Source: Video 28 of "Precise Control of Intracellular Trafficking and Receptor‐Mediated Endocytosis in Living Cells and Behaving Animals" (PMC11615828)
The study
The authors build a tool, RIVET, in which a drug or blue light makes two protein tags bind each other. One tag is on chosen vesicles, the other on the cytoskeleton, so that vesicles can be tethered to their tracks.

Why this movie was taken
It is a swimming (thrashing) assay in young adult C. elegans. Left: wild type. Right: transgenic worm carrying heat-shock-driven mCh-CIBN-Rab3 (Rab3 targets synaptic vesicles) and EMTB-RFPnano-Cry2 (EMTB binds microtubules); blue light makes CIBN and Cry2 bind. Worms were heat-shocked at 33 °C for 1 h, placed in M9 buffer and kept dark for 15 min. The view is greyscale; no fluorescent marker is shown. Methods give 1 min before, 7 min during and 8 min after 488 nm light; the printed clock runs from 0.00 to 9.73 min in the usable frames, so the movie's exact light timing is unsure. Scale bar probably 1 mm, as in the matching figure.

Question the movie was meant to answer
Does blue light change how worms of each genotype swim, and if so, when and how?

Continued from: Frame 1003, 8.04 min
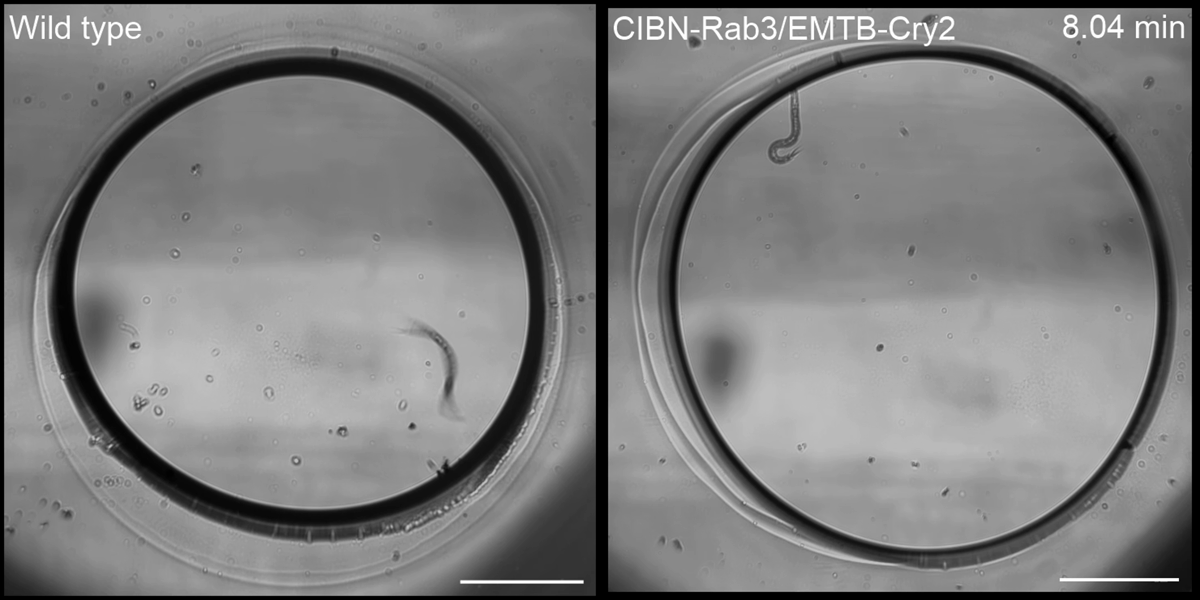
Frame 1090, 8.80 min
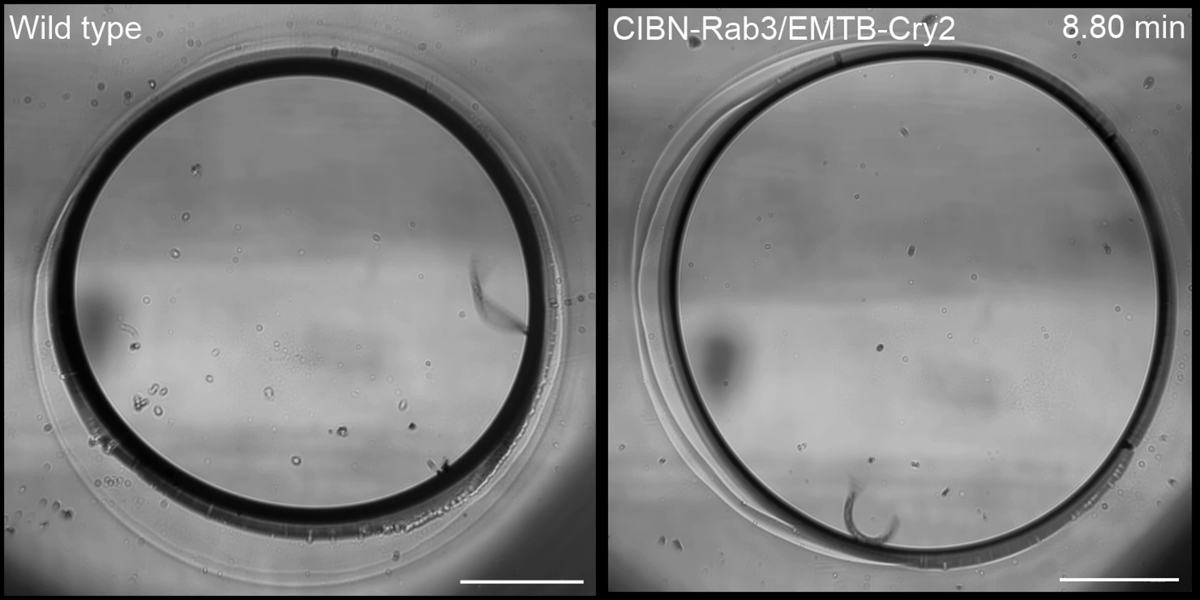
The transgenic worm's motor system restarts within seconds of the light ending. At 8.05 min the shaft leans, by 8.07 min the end at the drop's edge curls, and by 8.09 min S-shaped bends run along the whole body. At first it moves weakly, coiling at 8.14 min and making sharply resolved S-bends almost on the spot. From about 8.33 min its bends become large and blurred and it travels 3 mm in all, along the edge, into the interior and down to the lower edge. Strong swimming is thus back within about 20 s, reaching a deep U with blurred ends at 8.80 min.

This rules out lasting damage or simple exhaustion. The tight link to light-off argues for a light-dependent arrest, but the speed is hard to explain by unbinding alone: worms silenced by clustering vesicles with Cry2 recover swimming with a time constant of about 6 min [PMC9763335]. Freeing a small fraction of Rab3 vesicles may suffice, or light may have held the animal in a quiescent state that ends when light does. The small movements before light-off hint that the arrest was already loosening.

The wild type keeps thrashing around its drop, whose background still has its light-on shading, so it offers no light-off comparison yet.

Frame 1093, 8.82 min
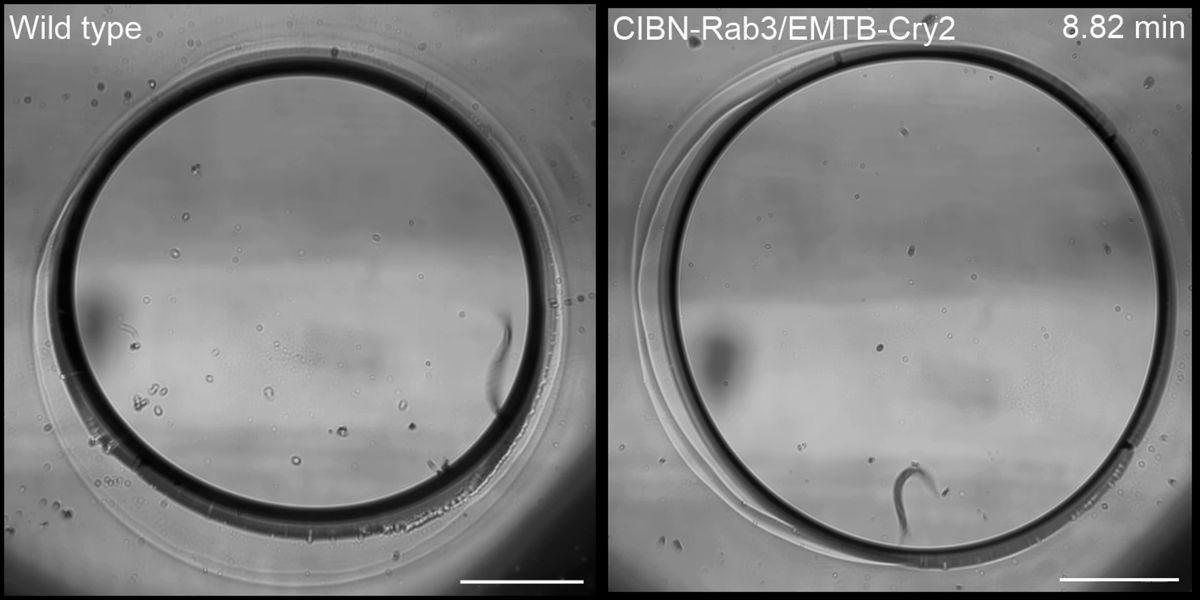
The transgenic worm's muscles now contract and relax quickly, so its motor synapses are releasing enough transmitter for fast, large bends less than a minute after its light went off. Within about a second the worm goes from a deep U into a tight coil, with its ends overlapping, then uncoils into a hook facing the other way, with the tip blurred, and shifts about 0.4 mm. This is nothing like the fixed hook held under light, and shows that release is no longer limiting for vigorous bending.

The coil looks like a deep turn in an animal that coiled in the dark before any light. Because it opens so fast, coiling says little about transmission; loss of movement is the sign that matters.

The wild type goes from a bent shape through a C to an S while sliding about half a millimetre along the edge, with steady drive. The background of its drop returns to its dark-phase shading only in these frames, so its light probably ended here, later than the transgenic worm's, and its swimming shows no break across the change.

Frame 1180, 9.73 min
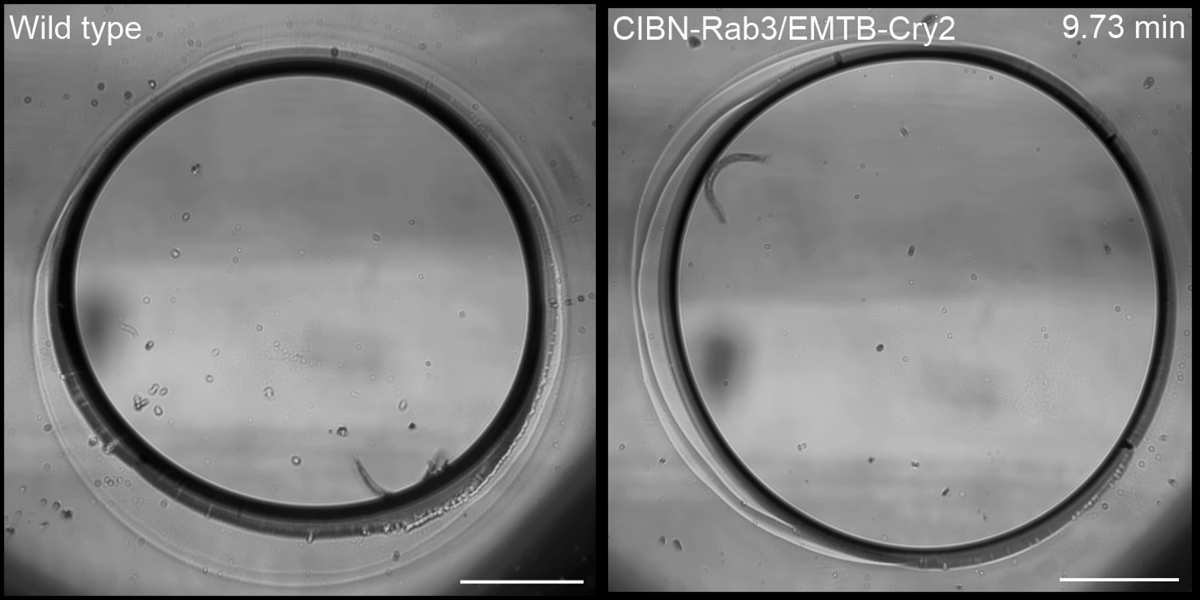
The transgenic worm's recovery now holds about 1.7 min into the dark, so its motor synapses are sustaining release rather than producing a brief burst. It swims roughly 1.5 to 2 mm between most sampled moments and over 3 mm across the drop by 9.73 min, passing through S, nearly closed C, hook and arch shapes. Its travel is as wide as in the dark minute before light, and its movement shows no clear further increase after the first half minute of recovery, so most of the return came early rather than building slowly.

Deep curls persist during effective travel, as before light, so they look like this animal's gait rather than unbalanced transmission.

The wild type swims around much of the edge, then doubles back, nearly hidden against the rim at 9.52 min, with no arrest after its own light has probably ended.

An abrupt, genotype-specific arrest that begins minutes into light and lifts within seconds of dark shows that this animal's swimming can be switched, and light-induced tethering is one possible cause. But this is one animal per genotype, beat rate is unmeasured, and no vesicles were seen; a transgenic worm kept dark would test for spontaneous quiescence.

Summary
Swimming in *C. elegans* needs motor neurons to keep refilling release sites with synaptic vesicles, so that cholinergic excitation and GABAergic relaxation can alternate along the body. Both worms swam in the dark (0.00–0.98 min), so expressing the fusion proteins had not by itself stopped transmission. Blue light came on at 1.01 min. The transgenic worm kept swimming vigorously for more than three minutes, then stopped within a second or two at 4.37–4.40 min, straight with one hooked end. It stayed so, apart from a shift at 7.54–7.56 min and a slight hook movement at 7.9 min, until its light ended at 8.01–8.04 min. It began bending again at 8.05 min, weakly at first, and swam strongly from about 8.33 min. The wild type kept swimming throughout. Light-driven tethering of Rab3 vesicles to microtubules could explain the arrest, but its abrupt start and end do not look like gradual depletion and refilling. The movie shows behaviour, not vesicles or transmitter release.

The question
Partly answered. In this pair, blue light was followed by a delayed, abrupt, nearly complete and reversible loss of swimming only in the transgenic worm, from 4.40 min until seconds after light-off. The wild type swam before, during and after light, so light alone is an unlikely cause. The background of its drop suggests its light lasted until about 8.81 min on the printed clock, so the two panels should not be compared at 8.01 min. The movie shows when, but not how: one animal per genotype cannot exclude spontaneous quiescence, which wild-type worms in liquid can show for minutes [PMC2834598], or a light effect specific to this animal. Beat rate cannot be measured at this sampling, so mild slowing in either worm could be missed.

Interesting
1. The transgenic worm swam for about 3.4 min of light and then stopped all at once, though Cry2–CIBN binding typically takes seconds and Cry2 clustering of vesicles stops worm swimming within about 20 s [PMC9763335]. Tethering may have crossed a threshold in the circuit, or the worm may have switched into quiescence. The abruptness is clear; its cause is a guess. Recording evoked currents during light would show whether release falls before movement stops.

2. Movement returned within seconds of light-off and was strong within about 20 s, whereas Cry2-clustered worms recover with a time constant of about 6 min [PMC9763335]. Freeing a few vesicles may be enough, or light itself may have maintained the arrest. I am sure of the timing, unsure of the reason. Testing worms carrying each fusion alone, and imaging Rab3 during recovery, would help.

3. The arrested worm held a straight body with a hooked, finely tapered end, probably the tail, and shifted twice before light-off. Wild-type worms resting in liquid also hold a sharply bent posture [PMC7478975], so this may be quiescence, a partial block or passive recoil at the drop's edge. Touching the arrested animal, or imaging muscle calcium, would distinguish these.

